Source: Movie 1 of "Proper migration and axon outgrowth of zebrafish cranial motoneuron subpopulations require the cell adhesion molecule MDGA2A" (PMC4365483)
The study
The authors examine where MDGA genes are expressed in zebrafish embryos and use morpholino knockdown to ask what MDGA2A does in the positioning of cranial motoneurons and the outgrowth of their axons.

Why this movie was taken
It is the wild-type reference, with no knockdown. The embryo carries Islet1-GFP, which labels cranial motoneurons, some cranial sensory neurons and several other cell groups; GFP is shown in grey and shows both cell bodies and axons. It was imaged live by digital scanned laser light sheet microscopy, over a region covering the nV (trigeminal), nVI and nVII (facial) axons. Single panel; each frame is a deconvolved, drift-corrected maximum projection of a 3D stack. Stacks were taken every 16 min, stated as 24–36 h post fertilization; no clock is printed, and 40 frames at this interval would span about 10.4 h. Scale bar 20 µm (the caption prints "mm", evidently an error).

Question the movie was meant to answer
How do the labelled cranial motoneurons and their axons behave over this period in a normal embryo?

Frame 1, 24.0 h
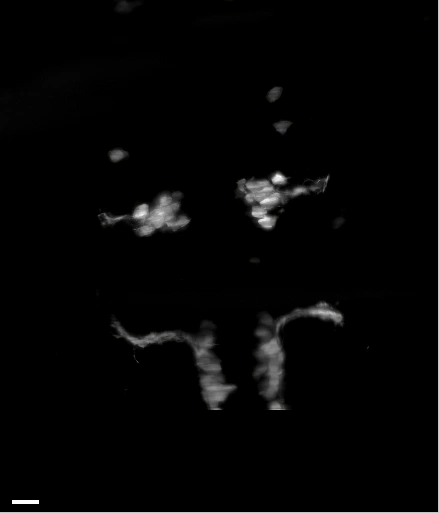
This is the hindbrain of a normal zebrafish embryo, with Islet1-GFP filling the cell bodies and axons of its cranial motoneurons on both sides of the midline. Taking anterior as up, the paired rostral clusters are most likely trigeminal (nV) motoneurons, and the paired columns behind them facial (nVII) motoneurons. In other work, nV neurons arise in rhombomeres 2 and 3 and innervate first-arch jaw muscles. Facial neurons are born in rhombomere 4, migrate caudally toward rhombomeres 6 and 7, and leave axons trailing back to the rhombomere 4 exit and second arch. As the unperturbed reference, the movie sets the normal cell positions and axon growth against which loss of the adhesion molecule MDGA2A can be judged.

Outgrowth has already begun in both nerves, with nVII ahead. The nV somata are packed together and send short processes laterally, ending in splayed, growth-cone-like tips. Each facial column joins a longer, thicker bundle that turns sharply outward, as expected if somata have already moved caudally from their exit point, though one frame cannot show migration. The columns continue past the imaged region. A fine side process leaves one facial nerve, probably an exploratory branch. No nVI axon is identifiable yet.

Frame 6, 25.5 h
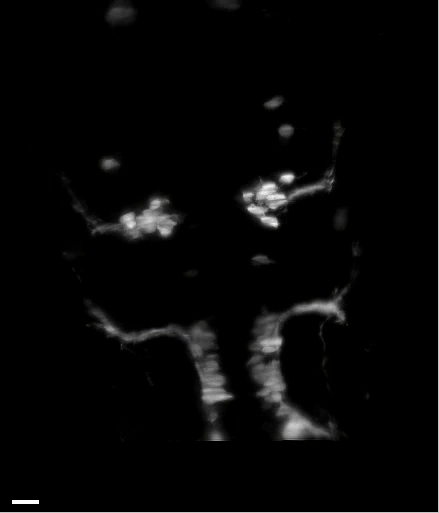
Trigeminal axons now switch from leaving the hindbrain to growing toward the periphery. Both nV nerves turn rostrally at their lateral end, one by 24.3 h and its partner from 24.6 h. The later one adds roughly 45 µm, most of it by 25.2 h, while its frayed shaft tightens into a straight bundle, probably as followers fasciculate on pioneers. The sharp, matching bends suggest a local guidance choice, perhaps at the exit point.

The better-resolved facial nerve divides at its tip: one branch heads rostrally from 24.6 h, and a thin one appears at 24.9 h and runs about 50 µm caudally. In other work, octavolateral efferents leave with nVII and turn caudally toward the ear and lateral line, so this could be one.

The facial somata stay stacked and mediolaterally elongated, without clear caudal movement. Faint paired cells brighten between the nuclei, possibly r3 trigeminal neurons accumulating GFP. The bright caudal mass enters largely because the imaged region shifted.

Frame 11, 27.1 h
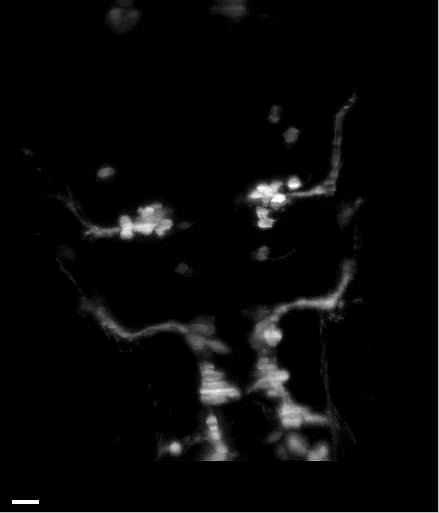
Axon growth is now shifting from scouting to consolidation along the chosen routes. One nV nerve lengthens about 20 µm by 25.8 h, then slows as its shaft brightens, while its partner extends sparse, beaded axons beyond a splayed front. The better-resolved nVII shows why pioneers matter: a faint rostral axon leads, and from about 26.5 h a thick bundle follows it, probably followers fasciculating.

The caudal branch of nVII reaches the edge of the imaged region and now consists of several strands. Similar fine processes on the other side strengthen, but do not prove, the octavolateral efferent reading.

The facial columns separate into discrete groups, with gaps opening from about 26.2–26.5 h. Their caudal ends barely move, so local regrouping, perhaps by rhombomere, fits better than bulk migration. Some cells elongate toward the midline, possibly forming dendrites or leading processes.

One isolated cell between the nuclei extends a fine lateral process of about 20 µm, clearest from 26.8 h. This supports its identity as an r3 trigeminal neuron starting its axon.

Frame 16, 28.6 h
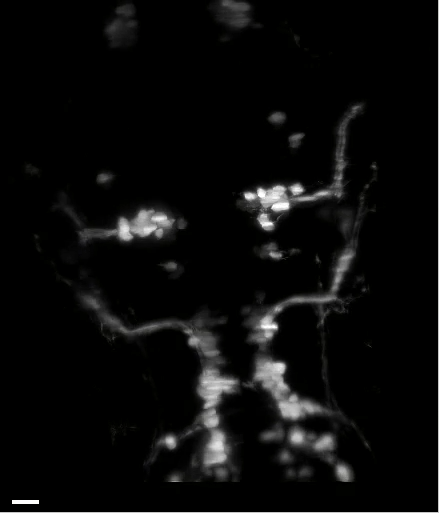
The facial neurons now look more like a migrating stream than fixed clusters. On one side the gap behind the rostral group fills with mediolaterally stretched somata by 28.3 h, and on the other the middle group extends caudally until it nearly meets the next. A thin strand running back toward the exit bend fits trailing axons. This weakens my earlier idea of stable regrouping, although single cells cannot be followed.

Facial axons lead outgrowth: the better-resolved nVII pioneers gain roughly 25 µm rostrally after forking briefly at 27.7 h, beside a blurred mass that grows between the nV and nVII nerves and may be a sensory ganglion. The matching nV nerve does not lengthen; its tip stays curved outward. Its partner's far axons collect into a blurred spot, as expected of tips turning into depth.

Caudally, both columns have a lateral process, one clearly meeting the caudal strands. I earlier called these columns facial, but their ends may include glossopharyngeal neurons or lateral line efferents, whose axons exit at rhombomere 6 in other work (PMC5055392).

The putative r3 trigeminal somata shift about 8–9 µm laterally on both sides, and one group now has two lateral processes. Far rostrally, probable oculomotor (nIII) neurons send out a lateral axon from 27.7 h.

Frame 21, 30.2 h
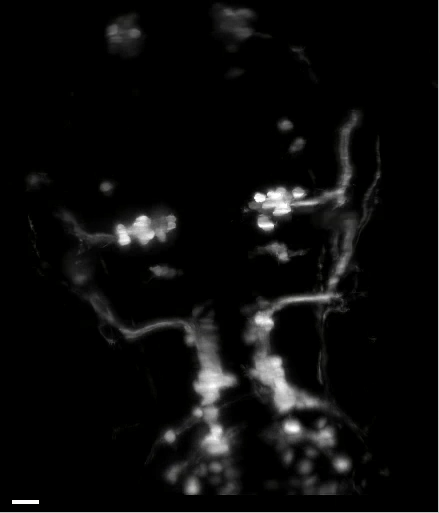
The facial nerve is still the main site of growth. On the better-resolved side, nVII pioneers gain about 20 µm rostrally, and the thick bundle behind them advances as parallel strands, as expected of followers using an existing path. From 29.5 h a bright strand also thickens along the older caudal branch and ends short of its far reach, probably a later axon following the first. The matching nV nerve again gains no length. Hindbrain landmarks draw about 5% closer rostrocaudally, by shortening or head tilt, and growth in depth would be hidden, so a true pause is uncertain.

The facial somata continue to close ranks: the middle and caudal groups merge by 29.2 h. Fine medial processes become clearer from 29.5 h, and one faint fibre spans the midline between the columns. These may be dendrites or crossing axons; in other vertebrates, inner-ear efferents reach the opposite side by branching axons or by migrating (PMC5401870).

The putative r3 trigeminal neurons stretch mediolaterally, with processes at both ends. The probable nIII axon, continuous with its nucleus at 28.9 h, bends caudally by 29.5 h. Behind nIII a few faint cells appear from 28.9 h, possibly trochlear (nIV) neurons switching on GFP.

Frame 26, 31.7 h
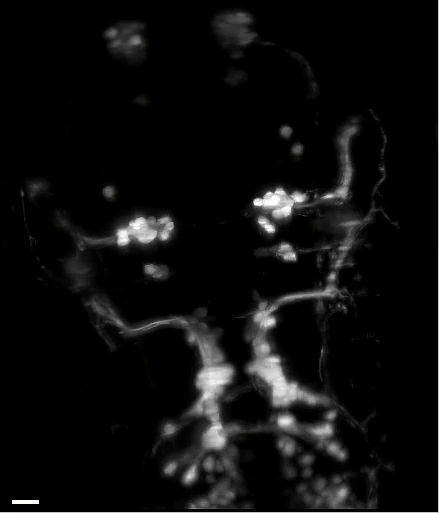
The caudal motor neurons are now building connections across the midline. The single crossing fibre between the facial columns thickens into a strand by 30.8 h. Behind it, the next caudal group extends its short medial processes, and from 31.1 h a broader band forms, linking both sides by 31.4 h. Two bridges fit dendrites or axons crossing together, perhaps including octavolateral efferents, but the projection cannot show which side they start from or whether they make contact.

Facial somata still move: on the better-resolved side, rounded cells enter the gap behind the exit bend from 30.5 h and lie against the main column by 31.7 h, as late caudal migrants would. From 31.4 h a fine process points from this bend toward the midline.

The putative r3 trigeminal neurons on that side commit to a lateral axon, which gains about 15 µm and reaches the nVII shaft in projection by 31.4 h, probably at a different depth. No rostral turn is visible yet.

The nVII pioneers gain roughly 25 µm on both sides; the better-resolved tip then bends medially. A side branch at its earlier fork lengthens to about 20 µm by 31.4 h, suggesting exploration of another target. The nV nerves still do not lengthen.

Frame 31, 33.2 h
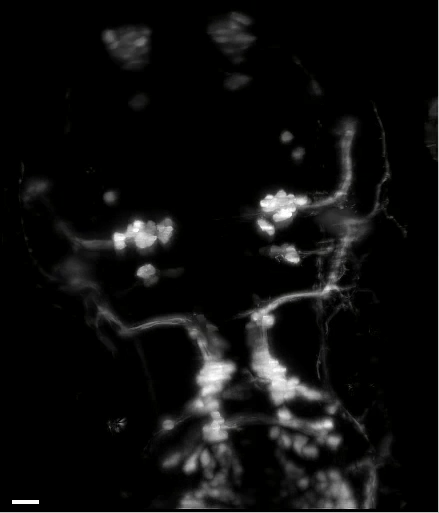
The facial somata are clearing the segment just behind the exit bend and packing more tightly caudally. On the better-resolved side, the cells between the bend and the main column close up with it by about 32.3 h, and thin parallel axons lie exposed where they had been by 32.9 h. The opposite column unveils similar strands. This strengthens the reading of caudal migration with trailing axons, although two round cells stay at the bend and the caudal ends hold still.

The less-resolved nVII keeps growing: a fine axon advances about 20 µm rostrally by 32.6 h. From then its caudal fibre is traceable for about 45 µm to the nerve, on a line where segments have shown since 25.5 h, supporting a bilateral caudal branch, possibly octavolateral efferents. The leading nVII tip slows to roughly 5–10 µm, but its side branch persists.

The putative r3 group on the less-resolved side shifts about 6 µm laterally and its lateral axon gains about 15 µm. A dimmer profile trails medially, either a process or a younger neuron. The rostral midline bridge loses its sharp strand, by pruning or altered depth, while the caudal one persists as several fine strands.

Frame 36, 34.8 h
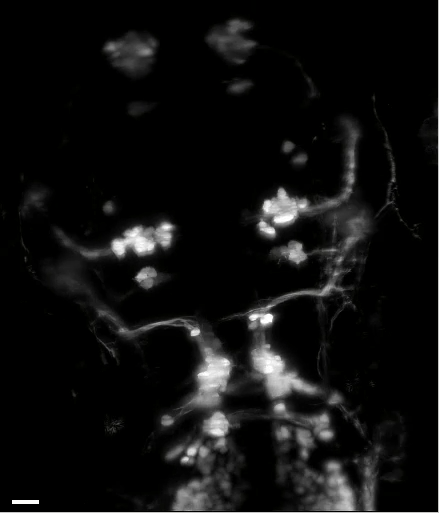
The facial neurons seem to be settling rather than migrating in bulk. The main columns stay compact, their rostral edges creeping a few µm toward the bend as the hindbrain shortens in projection, while a few somata stay at the exit bend and become bright, one on the less-resolved side from 33.8 h and a small group opposite. Cells have occupied both spots since about 27 h. They may be a non-migrating subset or late-departing facial neurons; a change in depth could also brighten them. On the less-resolved side, the main column separates from the next caudal cluster by 34.8 h.

Peripheral growth is slow: the leading nVII tip gains only about 5 µm and its side branch 5–10 µm. Centrally, the fine process from the better-resolved bend gains about 10 µm toward the midline and shows several strands.

The putative r3 axon on the less-resolved side now meets a strand running rostrally toward the nV root, clearest at 34.2–34.5 h. This is the turn expected of r3 trigeminal axons, though an independent tract crossed in projection could look the same.

Both midline crossings remain visible, so the earlier fading probably reflected depth. The opposite caudal nVII fibre loses its far half by 34.8 h, while its near part persists.

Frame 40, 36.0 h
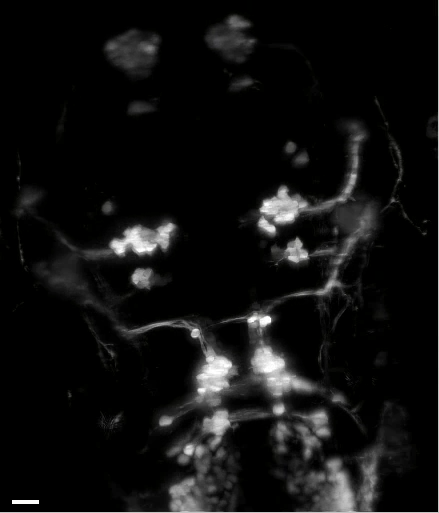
The less-resolved facial nucleus now clears the stretch behind its exit bend, as its partner did earlier. Dim somata still lie there at 35.1 h, but parallel axons stand exposed between the bend cell and the compact column by 35.7 h. This fits late somata moving caudally while their axons stay behind, although individual cells cannot be followed. The column's caudal end holds still.

At the opposite bend, the medial process brightens, gains about 5 µm and reaches the other exit bend in projection at 35.7 h. In other vertebrates, inner-ear efferents born in rhombomere 4 reach the opposite side by migrating or by branching axons (PMC5401870), so this may be one, or a facial dendrite. The caudal commissure resolves into several persistent strands, further evidence against pruning.

The putative r3 axon on the less-resolved side divides by 35.7 h, one strand running rostrally toward the nV root and another joining the nVII shaft in projection. This strengthens, but does not prove, a trigeminal identity.

The peripheral tips make no clear headway: the less-resolved nVII axon only regains the reach it had at 32.6 h, and the leading nVII tip barely advances, though a second strand lies alongside it, probably a follower. No nVI axon has become identifiable.

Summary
Cranial motoneurons connect brain to head muscle by placing their somata in segmental nuclei and sending axons out at fixed exit points. At 24.0 h both nV and nVII axons have already left the hindbrain. By 25.5 h the nV nerves turn rostrally; from about 27 h they add little visible length. Growth in depth could be hidden, and the hindbrain itself shortens by about 20% in projection from 27 to 36 h, truly or by tilting. Facial axons keep going: pioneers lead rostrally, thicker bundles follow from 26.5 h, and growth slows after about 32 h as side branches extend.

The nV somata stay in one cluster per side. Facial somata regroup and close gaps between 26 and 30 h, then clear the stretch behind the exit bend (30–36 h). They leave compact nuclei caudally, exposed axons and a few bright cells at the bend, which fits late caudal migration with trailing axons. Putative r3 trigeminal neurons extend axons and shift laterally. Fibres bridge the caudal midline from about 30 h. Labels span 12 h, but 16-min intervals would make it about 10.4 h, so rates are approximate.

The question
Partly answered. In this normal embryo, axons exit early, turn sharply and extend as pioneer-led bundles, while somata gather into paired nuclei. The 24.0 and 27.1 h frames show nV turning and nVII branching; 27.1–33.2 h shows continued facial outgrowth, with a fork that the authors' companion movie, cropped from this same embryo, calls a choice point; 30.2–36.0 h shows facial somata condensing and the axons behind the bend becoming exposed. In other work facial migration is largely complete by 38 h (PMC5055392).

Migration of individual facial cells is inferred, because crowded somata cannot be tracked in projection. Muscle targets are not visible, and nVI is never identified; in other work abducens neurons lack GFP in this line (PMC7599068). One embryo gives no measure of normal variation, and without a knockdown the movie says nothing about MDGA2A's role.

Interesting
First, the putative r3 trigeminal groups move away from the midline between 27.1 and 36.0 h, about 30 µm on one side and 20 µm on the other, while growing from one or two visible cells to small clusters. Lateral axons precede most of this, and one meets a strand running rostrally toward nV. Axons might guide somata, or new cells might shift the group's centre. The displacement is fairly certain; identity and mechanism are not. Photoconvert single cells, track them in 3D, and cut the axon early.

Second, a few somata hold their place at the facial exit bend from about 27 h and brighten as their neighbours clear; from 31.4 h one side sends a process medially that reaches the opposite bend in projection by 35.7 h. They could be non-migrating facial neurons, late-born cells or inner-ear efferents. The cells' persistence is likely, their identity a guess. Birthdate them, and backfill from the ear and second arch.

Third, the caudal bridge resolves into several strands by 36.0 h, perhaps dendrites or crossing axons of efferent neurons. The bridge is clear, but its origin and any contacts are unknown. Sparse single-cell labelling with dendritic and synaptic markers would show both.

